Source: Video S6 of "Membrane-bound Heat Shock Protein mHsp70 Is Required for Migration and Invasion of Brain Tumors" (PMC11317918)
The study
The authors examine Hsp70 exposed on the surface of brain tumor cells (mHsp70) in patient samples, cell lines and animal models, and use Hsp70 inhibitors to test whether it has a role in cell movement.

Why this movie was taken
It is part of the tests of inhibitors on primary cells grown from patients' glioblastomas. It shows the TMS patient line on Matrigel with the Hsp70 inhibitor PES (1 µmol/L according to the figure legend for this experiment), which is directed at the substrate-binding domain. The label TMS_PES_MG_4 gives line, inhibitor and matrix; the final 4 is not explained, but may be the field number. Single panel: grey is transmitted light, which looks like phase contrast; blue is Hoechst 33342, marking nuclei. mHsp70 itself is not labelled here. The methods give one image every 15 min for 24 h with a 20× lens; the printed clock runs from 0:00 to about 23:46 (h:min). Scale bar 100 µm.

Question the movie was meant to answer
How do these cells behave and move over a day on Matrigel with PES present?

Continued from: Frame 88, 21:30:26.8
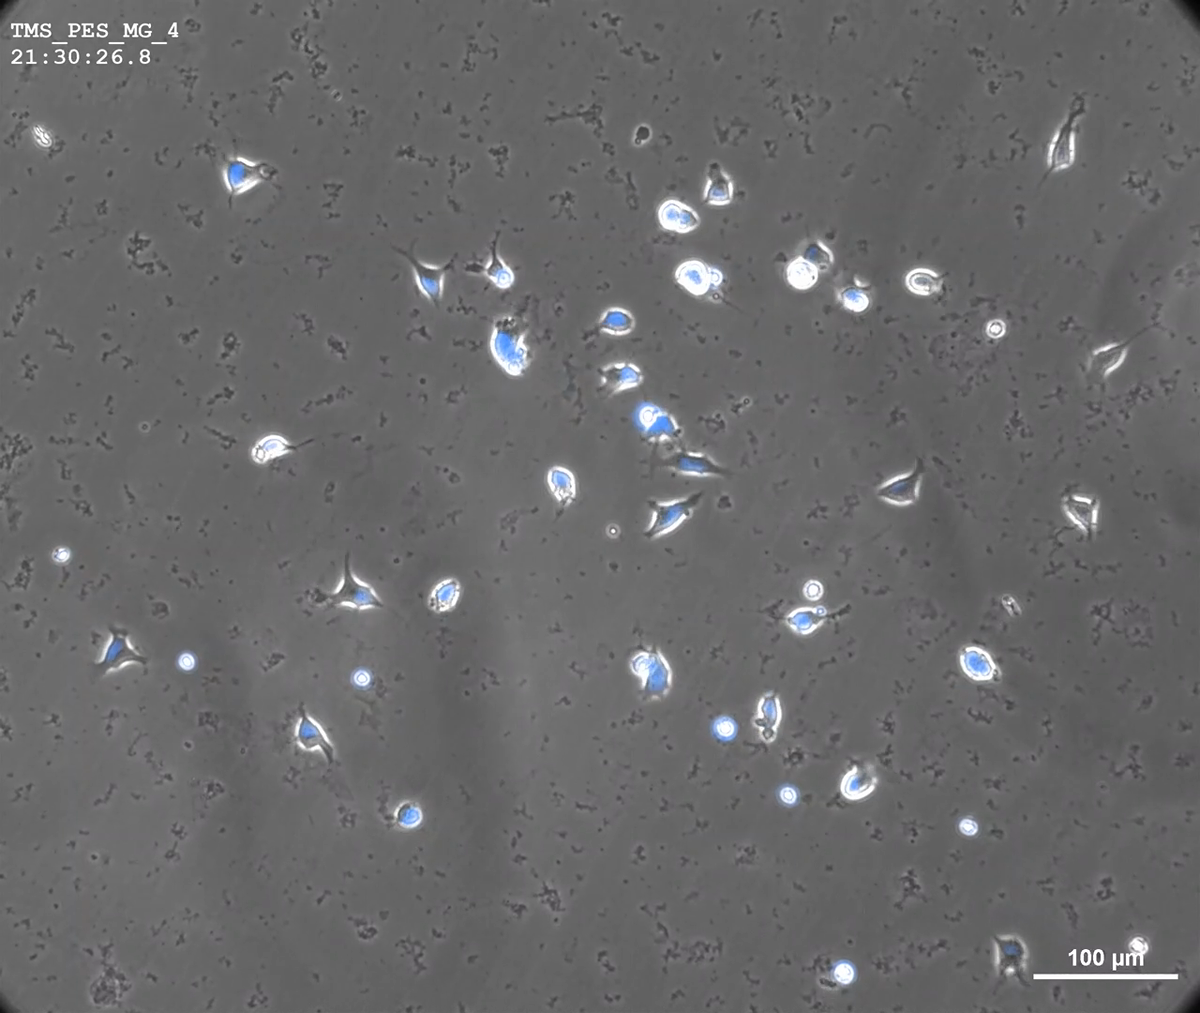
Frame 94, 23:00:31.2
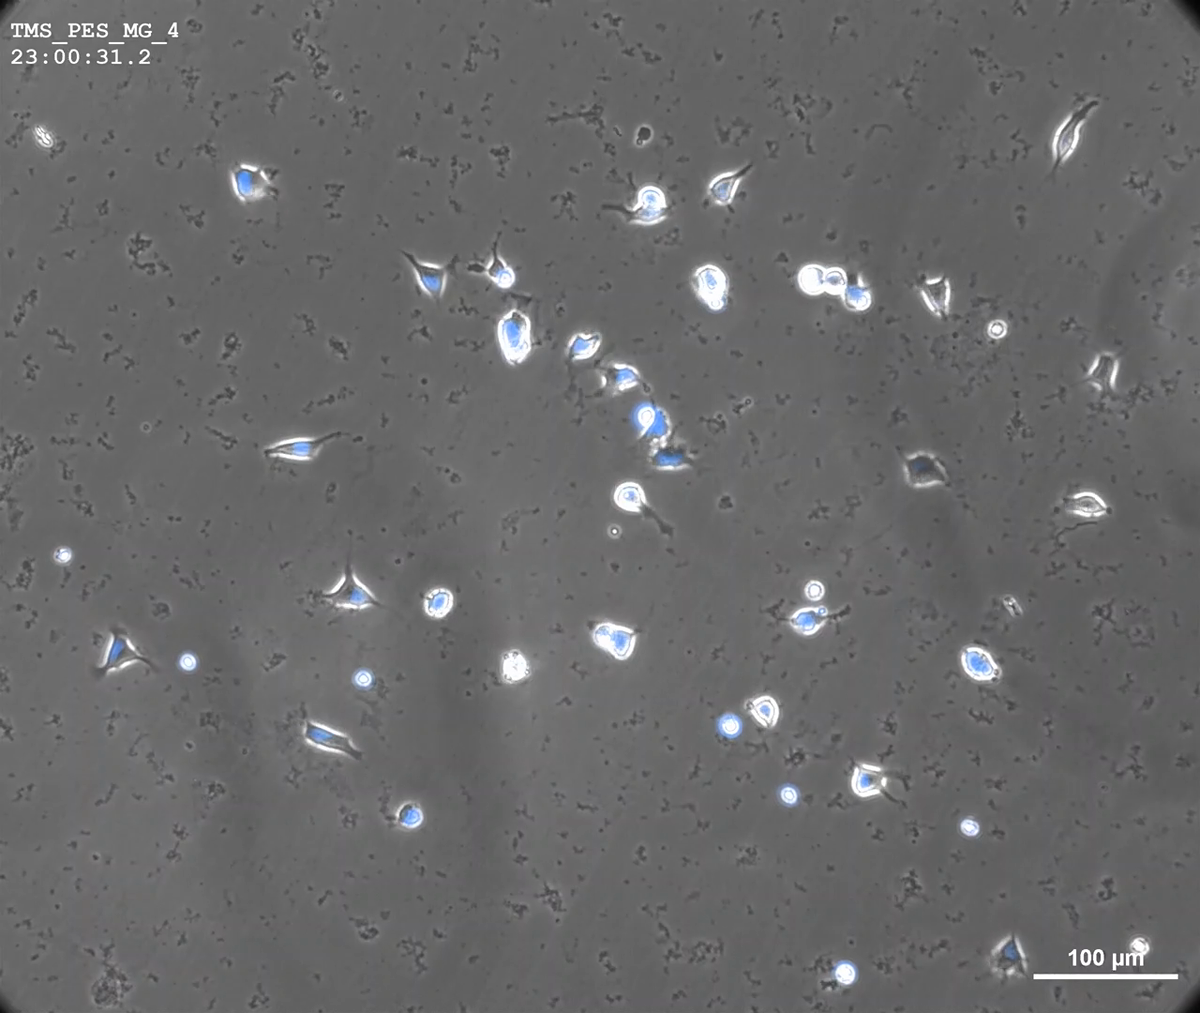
One more cell loses its hold on the Matrigel with PES present, while its neighbours keep cycling through rounding and spreading. The lone cell left of the middle cluster becomes a knobbly sphere by 21:45 without a distinct Hoechst-marked nucleus. It then shifts about 30, 65 and 55 µm in successive 15-minute steps, slowing by 23:00. Passive rolling fits better than crawling, and the blebbed surface suggests dying, although bleb-driven movement or loosely attached mitosis remain possible.

The cell below the middle cluster rounds by 22:00, grows long processes by 22:45, then pulls up to become round with one trailing process, while its former partner draws back to the cluster. The lower pair moves about 35 µm together, so a maintained contact can accompany migration. A weakly stained upper-right cell climbs past the stationary round cell, ending between it and its neighbour by 22:45.

Reversibility persists: the far-right cell rounds and re-elongates within about 30 minutes, and a rounded left cell becomes a spindle. No clear division appears.

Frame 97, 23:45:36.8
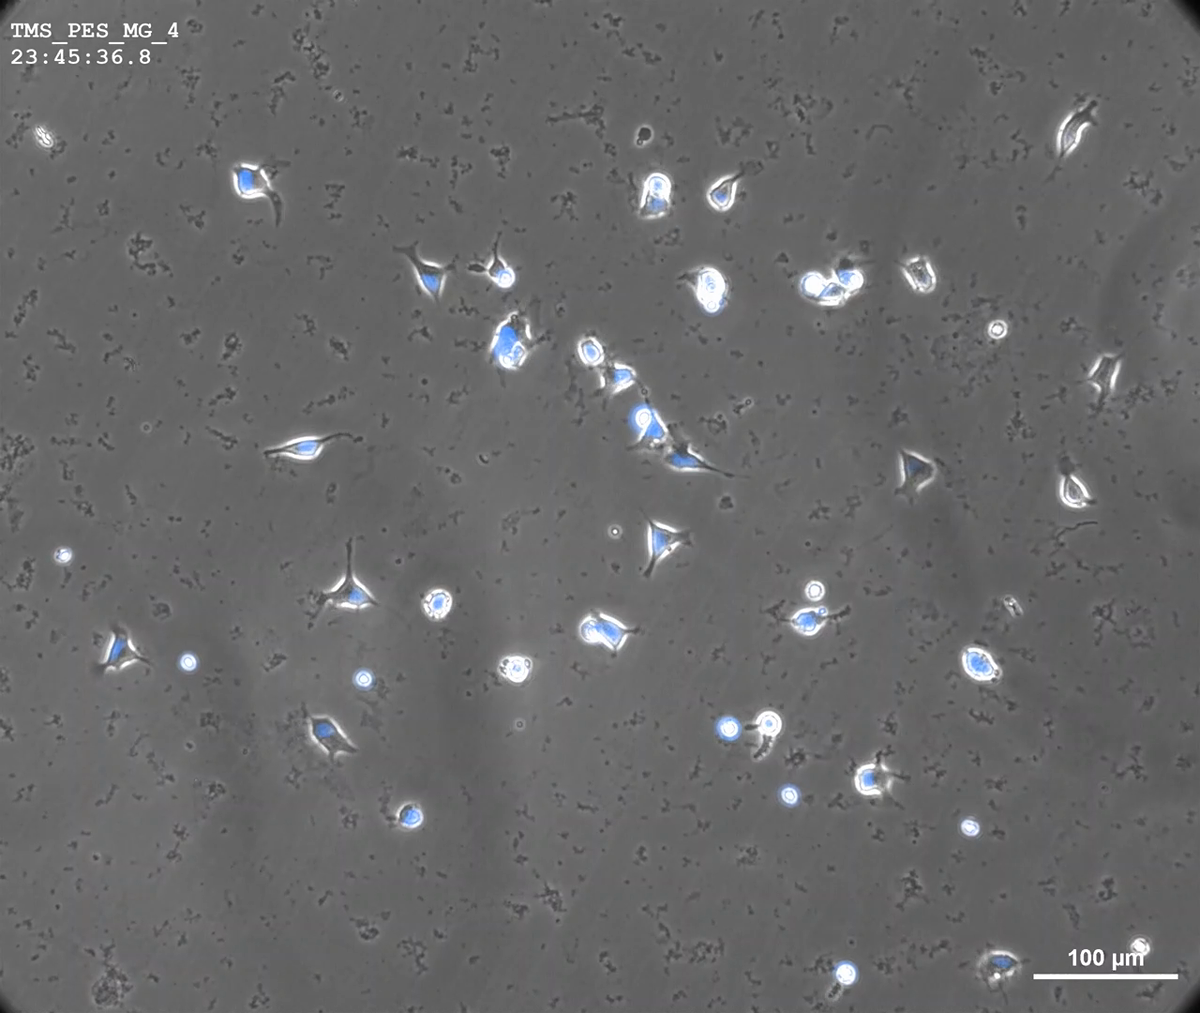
The cells end the day still able to build processes and migrate with PES present. The clearest case is the cell below the middle cluster, which takes up its single process by 23:15, then grows new ones and becomes a three-pronged spread cell about 40 µm away, roughly 50 µm/h. It moves in the direction of the process I called trailing, so that process was probably leading and served as an anchor. The middle cluster's lowest cell and the lone upper-left cell each extend a process of about 30 µm.

The far-right cell moves about 15 µm and extends away from its old strand, which stays behind, so that anchor has probably been released. The knobbly sphere stops travelling but stays lobed, favouring passive displacement and a dying cell over bleb-driven migration. The stationary cell's trio rearranges after 23:30.

Such movers are now a minority. Among tracked Hoechst-marked nuclei of mobile cells, median net movement has fallen from about 8 µm per hour in the first eight hours to about 4 in the last eight. Over the movie, PES at this dose neither abolishes motility nor locks cells in a rounded state, and no division is confirmed. Without an untreated comparison, the cause of this slowing is unknown.

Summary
These patient-derived glioblastoma cells move on Matrigel by repeatedly gripping, pulling and letting go, probably through integrin adhesion, actin protrusion and actomyosin contraction. At 0:00 most are polarised, with processes up to about 75 µm long. By 1:45 several draw their nuclei along a process. Around 2:00-5:15 several cells, including isolated ones, become compact, then re-spread; how widely is uncertain, because compression hides thin processes until 7:15. Afterwards individual cells alternate between rounded and spread. The fastest cells cover 20-55 µm/h, one about 75 µm in an hour (7:15-8:15), in either shape. Most are slower: mobile Hoechst-tracked nuclei shift a median of about 8 µm net per hour in the first eight hours and about 4 in the last eight. Contacts form and break throughout, suggesting that traction often exceeds cell-cell adhesion; bodies that seem to split are mostly overlapping cells parting. One rounded cell develops two Hoechst masses at 19:30-19:45, then becomes unequal, swells and drifts away after 20:00; another blebbed cell detaches after 21:45. Both are probably dying, and no division is confirmed. At 23:45 attached cells still extend processes.

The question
The movie partly answers the question. It shows clearly that, with 1 µmol/L PES present, TMS cells on Matrigel stay motile for a day, mostly as individuals that change shape and partners and stay within the same general region. Process-led translocation at 1:45, compact migration at 4:15 and 15:15-17:00, and new processes at 23:45 support this. Movement declines over the day, but without an untreated comparison the movie cannot show whether PES causes this, the early compaction or the lack of confirmed division. A later study using the same line, matrix and dose reports that PES lowers mean speed in unsorted cells but raises it in TMS cells sorted for high mHsp70 (PMC12367852). Here mHsp70 is unlabelled, and this is one field whose tracking misses weakly stained cells.

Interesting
First, tracked nuclei slow: about 15-20% of hourly displacements exceed 20 µm in the first eight hours, but only 7-9% in the last eight. I am fairly sure of the trend, unsure of the cause: PES, light with Hoechst or ageing medium could each slow cells. Vehicle controls, delayed PES addition and reduced illumination would separate these.

Second, several upper-right cells show weak Hoechst signal yet move well. They might export the dye through ABCG2, a transporter of Hoechst 33342 (PMC5381900), but uneven loading, focus or illumination could explain it. The transporter idea is speculative; an ABCG2 inhibitor, antibody staining and a second DNA dye after fixation would test it.

Third, some compact cells travel as fast as spindles, and some joined pairs turn while keeping contact. The cells may switch between adhesion-rich and weakly adhesive motility, with cell-cell junctions sometimes outlasting matrix grip. Compact movement is well supported; the mechanism is a guess. Live actin and adhesion reporters, with myosin, integrin or cadherin inhibition, could test it.

